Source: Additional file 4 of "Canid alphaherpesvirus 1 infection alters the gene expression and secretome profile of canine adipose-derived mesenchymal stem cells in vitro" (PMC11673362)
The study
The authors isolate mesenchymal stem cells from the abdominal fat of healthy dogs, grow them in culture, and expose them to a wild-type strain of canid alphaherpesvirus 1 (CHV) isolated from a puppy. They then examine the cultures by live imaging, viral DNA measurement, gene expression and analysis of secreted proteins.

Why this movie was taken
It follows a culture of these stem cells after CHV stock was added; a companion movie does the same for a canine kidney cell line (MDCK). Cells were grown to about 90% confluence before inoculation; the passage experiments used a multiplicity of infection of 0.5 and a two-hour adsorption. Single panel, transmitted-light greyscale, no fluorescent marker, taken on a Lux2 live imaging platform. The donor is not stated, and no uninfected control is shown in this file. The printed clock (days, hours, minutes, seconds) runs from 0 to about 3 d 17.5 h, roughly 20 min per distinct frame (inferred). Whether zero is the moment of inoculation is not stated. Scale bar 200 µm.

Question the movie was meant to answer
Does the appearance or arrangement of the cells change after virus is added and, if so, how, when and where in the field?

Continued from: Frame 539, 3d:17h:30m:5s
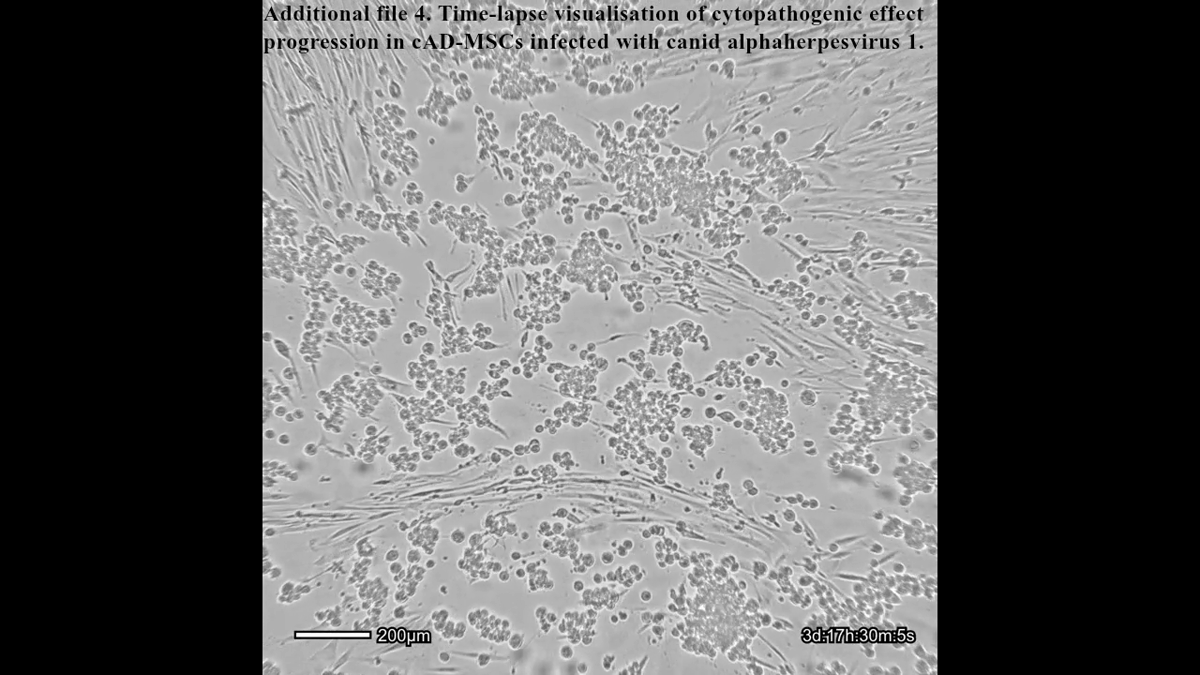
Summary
Canine fat stem cells form a sheet of aligned spindle cells, presumably held taut by actomyosin and dish adhesions. From 1 h 15 min, when the field switched to another patch, to about 12.5 h, the cells crawled, largely filled a gap and smoothed their streams. Round bodies increased by roughly half by 1 d, and a mid-sheet cluster grew past 200 µm by 1 d 11 h, with smaller groups starting at both sides of the field. Several more foci were distinct from about 1 d 14 h, then lengthened, and the main ones joined by 2 d 2 h. Bare dish opened inside the damage from about 2 d 3 h as rounded cells let go and neighbouring tension probably pulled edges apart. Strained bridges parted at about 2 d 13 h and, after thinning strand by strand, at 2 d 22 h. Thereafter, released cells clumped, split and regrouped while surviving streams eroded from their edges. At 3 d 17.5 h, thinned but aligned strands remained over less than a fifth of the field. Herpesvirus replication, cytoskeletal breakdown and spread to neighbours would explain this sequence, but none was imaged directly.

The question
Yes: the cells change from spread, aligned spindles to round, clustered bodies separated by bare dish. The movie answers how, when and where fairly clearly, but only partly establishes that virus is the cause. At 1 d 11 h, rounding is focal, chiefly mid-sheet, with a looser site below and small groups beside the left-hand gap and near the right edge. By 2 d 13 h, the left-hand gap and mid-sheet band form one damaged zone, while the upper and lower foci are extensive. By 3 d 4 h and 3 d 17.5 h, damage occupies most of the field, sparing parts of the lower arc and the upper-left and right-hand streams. In the companion MDCK culture, also given virus, single round cells appear scattered through the sheet and reach nearly the whole field by about 2 d 12 h, so the stem cells fail more focally and leave more survivors. Without an uninfected control, viral label or stated inoculation time, cause and true post-infection timing remain open. The 0 h frame cannot serve as a same-patch baseline.

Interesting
1. Parts of the lower arc stay aligned for more than a day beside damage. Virus may cross between streams less readily than along them, or these cells may be protected by interferon or simply delayed. The persistence is clear; its cause is uncertain. Reporter CHV, viral-antigen staining and interferon-pathway blockade, on patterned aligned and unaligned sheets, would test this.

2. Stretched bridges thin as neighbouring cells round, and their last links then part quickly. Tissue tension may therefore enlarge damage beyond the infected cells. I am moderately confident that tension contributes. Traction-force imaging, laser cutting and mild myosin inhibition, with viral load measured, could separate mechanical loss from infection.

3. Rounded cells lose the dish yet stay in clumps that split and rejoin. Cell-cell adhesion may outlast dish adhesion, possibly keeping infected cells in contact; trapped fibres, sticky debris or fusion could also contribute. I am confident of the regrouping but not of the mechanism. Cadherin, integrin and membrane labels, viability dyes and adhesion blocking would test it.

